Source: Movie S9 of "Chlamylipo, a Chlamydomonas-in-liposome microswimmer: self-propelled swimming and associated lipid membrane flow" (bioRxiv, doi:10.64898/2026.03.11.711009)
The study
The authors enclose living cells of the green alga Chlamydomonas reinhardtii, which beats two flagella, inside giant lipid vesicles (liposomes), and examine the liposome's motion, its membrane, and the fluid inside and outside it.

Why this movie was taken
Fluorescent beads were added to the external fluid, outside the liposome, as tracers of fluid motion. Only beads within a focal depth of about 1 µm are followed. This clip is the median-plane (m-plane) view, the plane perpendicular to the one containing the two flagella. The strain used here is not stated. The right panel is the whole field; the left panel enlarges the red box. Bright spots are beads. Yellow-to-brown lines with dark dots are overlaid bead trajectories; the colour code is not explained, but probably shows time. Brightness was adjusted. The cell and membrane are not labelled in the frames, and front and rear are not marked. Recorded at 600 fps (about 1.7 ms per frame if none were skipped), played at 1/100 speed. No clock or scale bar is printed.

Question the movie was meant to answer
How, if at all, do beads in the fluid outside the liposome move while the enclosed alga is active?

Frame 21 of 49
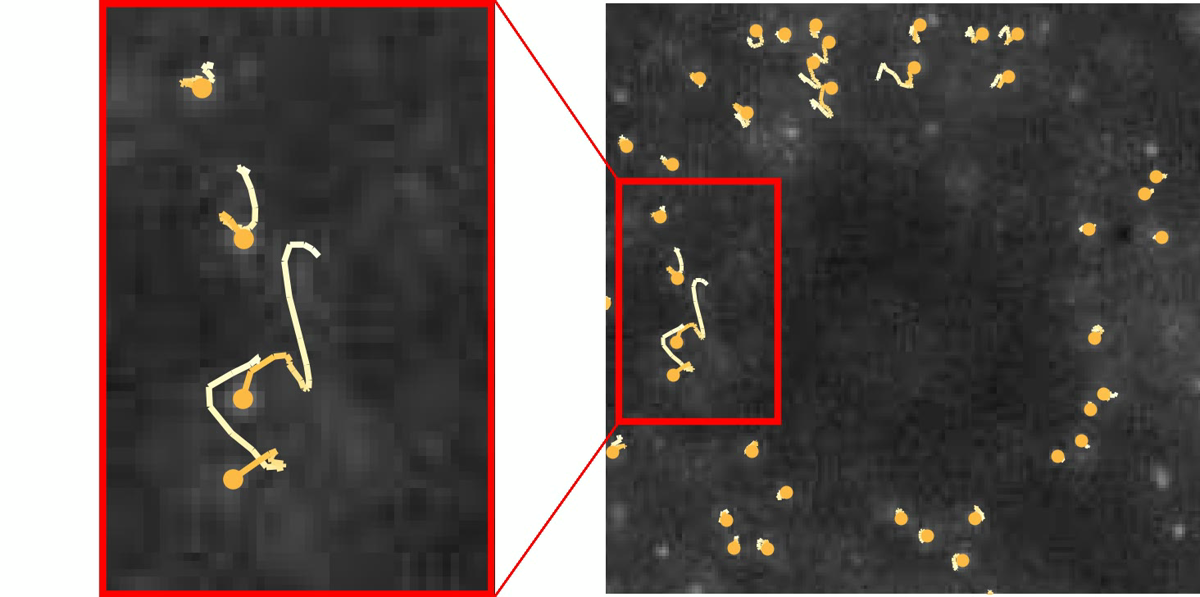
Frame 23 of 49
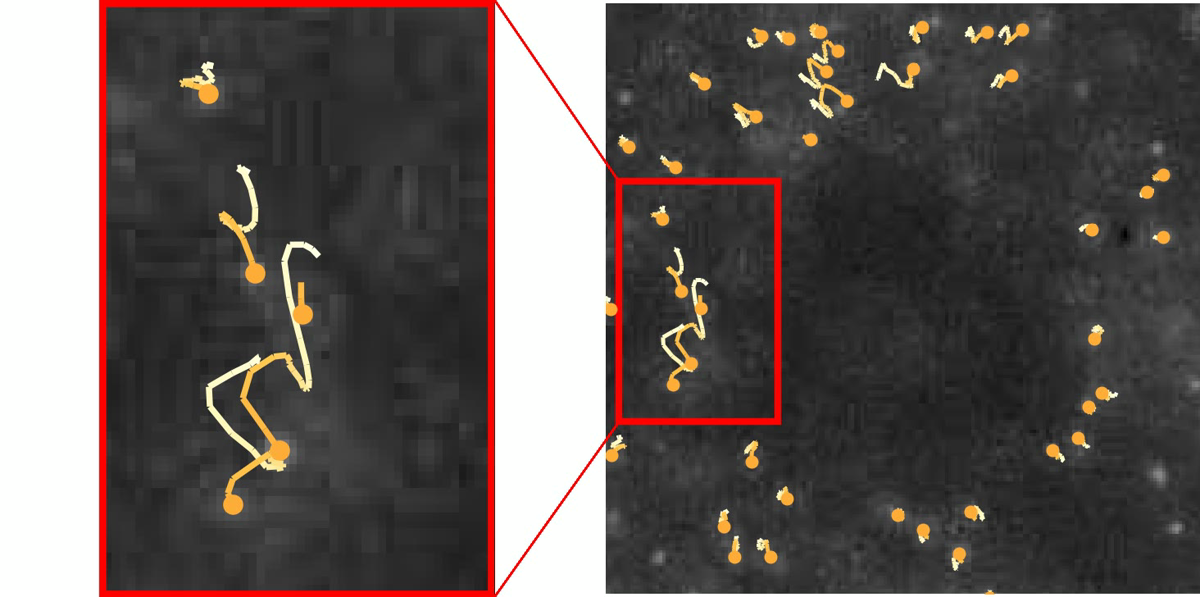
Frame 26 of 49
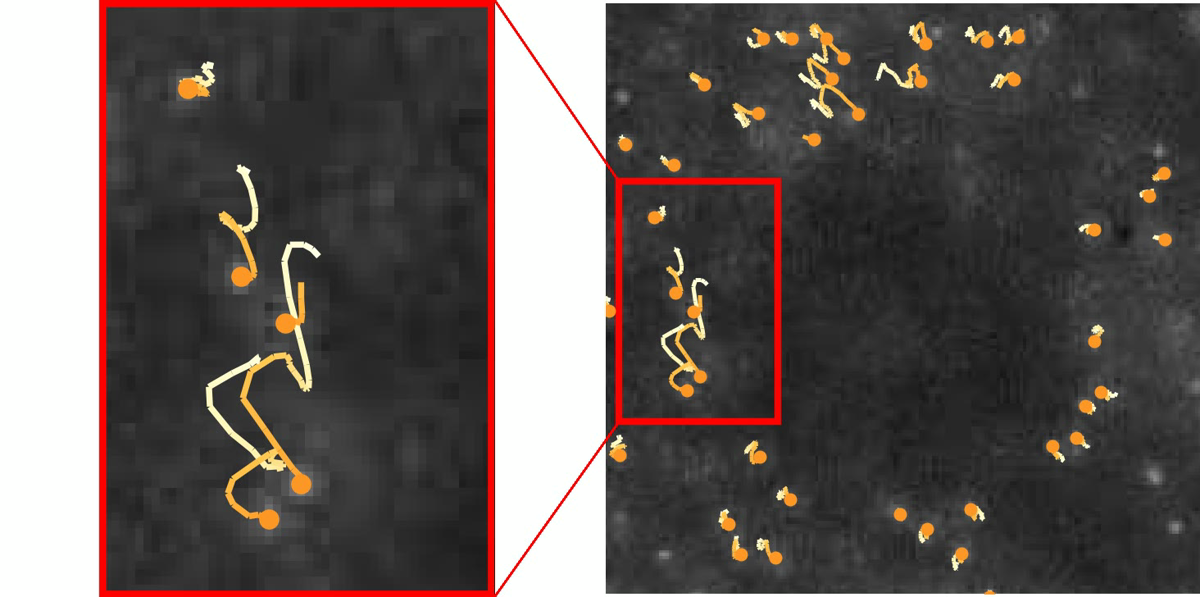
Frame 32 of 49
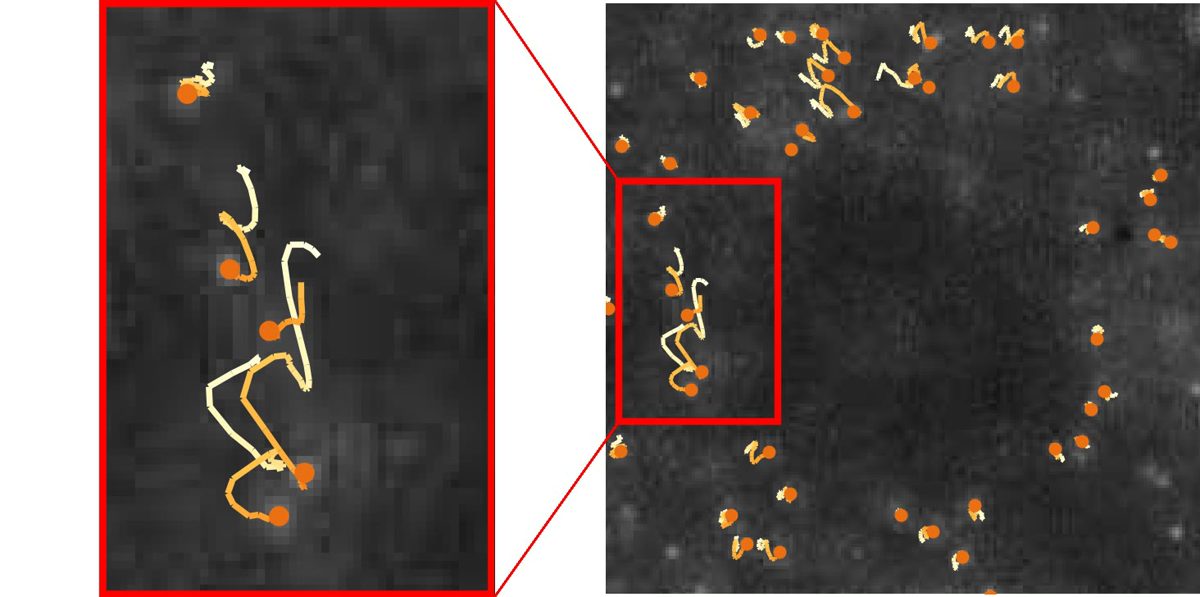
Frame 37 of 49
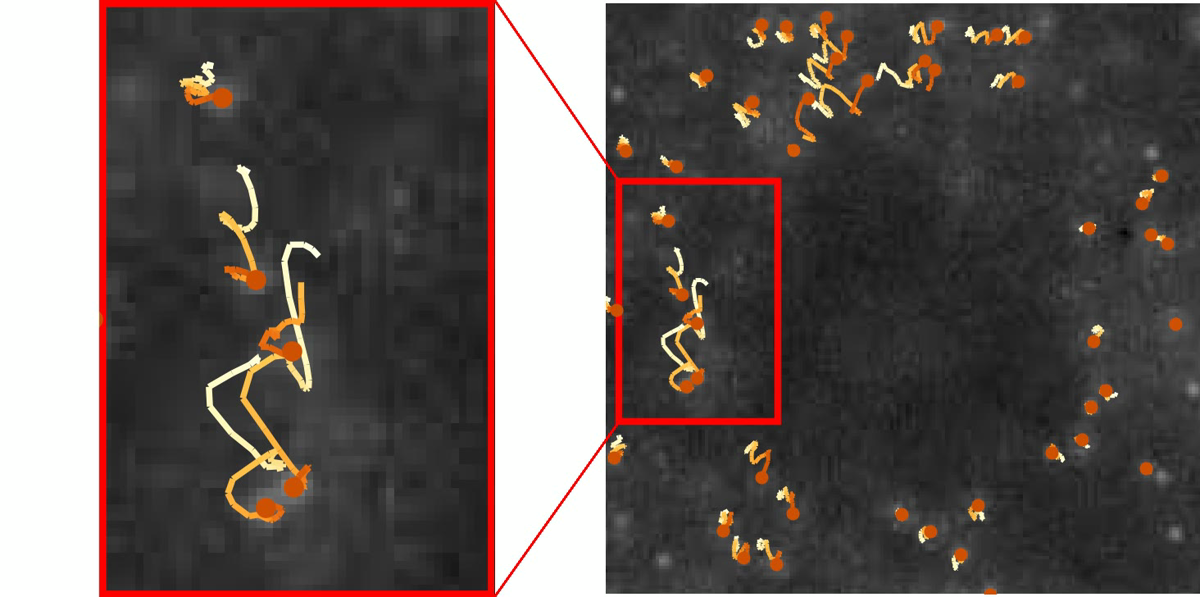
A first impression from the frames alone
The local drive collapses within one cycle at almost the same place. The frames allow a place-matched comparison the notes did not make. Around frame 18 the once-nearest bead leaves this spot on a full outward swing and long forward run. Around frames 35 to 39 the newly tracked bead, at nearly the same image position, moves inward and makes only a short forward excursion. Yet the second-cycle path of the once-nearest bead closely resembles the first-cycle path of the bead ahead. So the pattern held from cycle 1 to 2 and changed sharply from 2 to 3. Advance of beads out of a fixed driven zone therefore cannot be the whole explanation. Inference: the cell reoriented, a flagellum changed how it contacts the membrane, or the two flagella changed their relative phase. Steady roll would predict a more gradual change. Bead depth is the main caveat.

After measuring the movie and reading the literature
Outside flow fades, then reverses, within three beats
Beads beside a lipid vesicle holding a swimming alga were swept along strongly for two beats and hardly at all on the third, and the longer recording of this one vesicle suggests this is the falling edge of a slow push-and-return rhythm of about four per second that the authors already report and attribute to the cell's rotation.

The first reader compared two beads passing nearly the same spot beside the vesicle. In the second beat one swung out and ran far down the side; in the third the other barely moved. The reader inferred a sudden change in the cell or its flagella and thought steady roll too gradual.

Two limits come first. The cell and flagella cannot be seen here, so no cause is tested directly. And everything below comes from one vesicle filmed for one second: Movies S9 and S10 are consecutive pieces of S11.

The drop is real, but the place match is not sound. The second bead is a blurred patch, typically 4-5 pixels wide against 1.3-1.4 for the first, so it lies at another depth, one of the reader's own refuting conditions. The drop survives without it: all three beads followed through the three beats lose most of their run in the third, and the mean displacement per beat near that side goes +1.84, +2.33, -0.01, -2.00 raw pixels. The flow does not merely stop; it reverses.

In the longer record this looks like one falling edge of a slow rhythm. Near the left side the best fit is 4.1 Hz, it does not depend on where beat windows start, and it appears in unwindowed velocity. Three later falls contain single steps of 1.96-2.28 pixels, against 2.34 here. A slow cycle is only about nine beats, so roll can take the flow from peak to reversal in two or three beats.

Several measurements weaken this. Against noise with realistic beat-to-beat correlation, the rhythm is borderline near the left side (p 0.057) and not significant far left (0.18) or right (0.15). Unwindowed peaks there are at 2 and 3 Hz. The fit is weaker in the second half. The near-left fall is steeper than a sine wave, and the other sides start to decline a beat earlier. A faster change added to roll is therefore not excluded. The inside-fluid movie gave a different, unresolved frequency.

The source paper already reports the slow motion, at about 4 Hz, and explains it by cell rotation; Fig. 4 shows this clip and the reversed flow that follows. The published version says the same, and free cells roll at 1-2 Hz. I rely on that report for the rhythm more than on my own statistics. What is left is small: the clip labelled as one plane already contains the crossover to the other.

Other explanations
(1) Defocused bead: true of the newly tracked bead, and so a certain contributor to the place match, but insufficient: the 3 followed beads and the near-left mean also drop. About 0.08 as main cause.
(2) An extra, faster change (flagellar contact, phase, or a wobble of the cell) on top of roll or instead of it. For: the near-left fall is steeper than the sine, and the near-left drops one beat later than the far left and right. Against: falls of the same size recur later, and beats continue with no obvious gap (intervals 12-22 frames, mostly 14-16). Flagella were not imaged, so this cannot be excluded. About 0.13.
(3) Beads advanced out of a fixed driven zone. Against: flow reverses, and several sides change sign within about one beat of each other. About 0.02.
(4) Tracker or overlay error: overlay linking is poor for the new bead and for two merged beads near frames 27-37, but raw S11 tracks reproduce the drop. About 0.02.

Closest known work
Nearest, opened (passages): PMC13333194, the published version of the source; same external flow, about 4 Hz, attributed to rotation. Left over: only the per-beat profile, i.e. that the sign change falls in the third beat of this clip. PMC7617974 (opened, passages): free Chlamydomonas rolls at 1-2 Hz because of a non-planar beat; no vesicle. PMC12931262 (opened, passages): a spinning magnetic particle drives membrane slip in a vesicle; no cell. Abstract only: PMC9407364 (bacteria make vesicles swim by membrane tubes) and PMC8758135 (inverted vortex flow around Chlamydomonas confined between plates).

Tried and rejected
Patch phase correlation failed. A faster fall than rise is not supported. S8 gave a windowed 6.3-6.5 Hz, not the paper's 4 Hz; beat aliasing was not excluded because follow-up scripts failed, so it supports neither side. Vesicle-edge detection was unreliable, so distance from the membrane was not controlled as the vesicle drifted. My earlier statement that far left and right fall in the same beats was too strong and is corrected. No cell-free external-flow control was found among the movie legends.

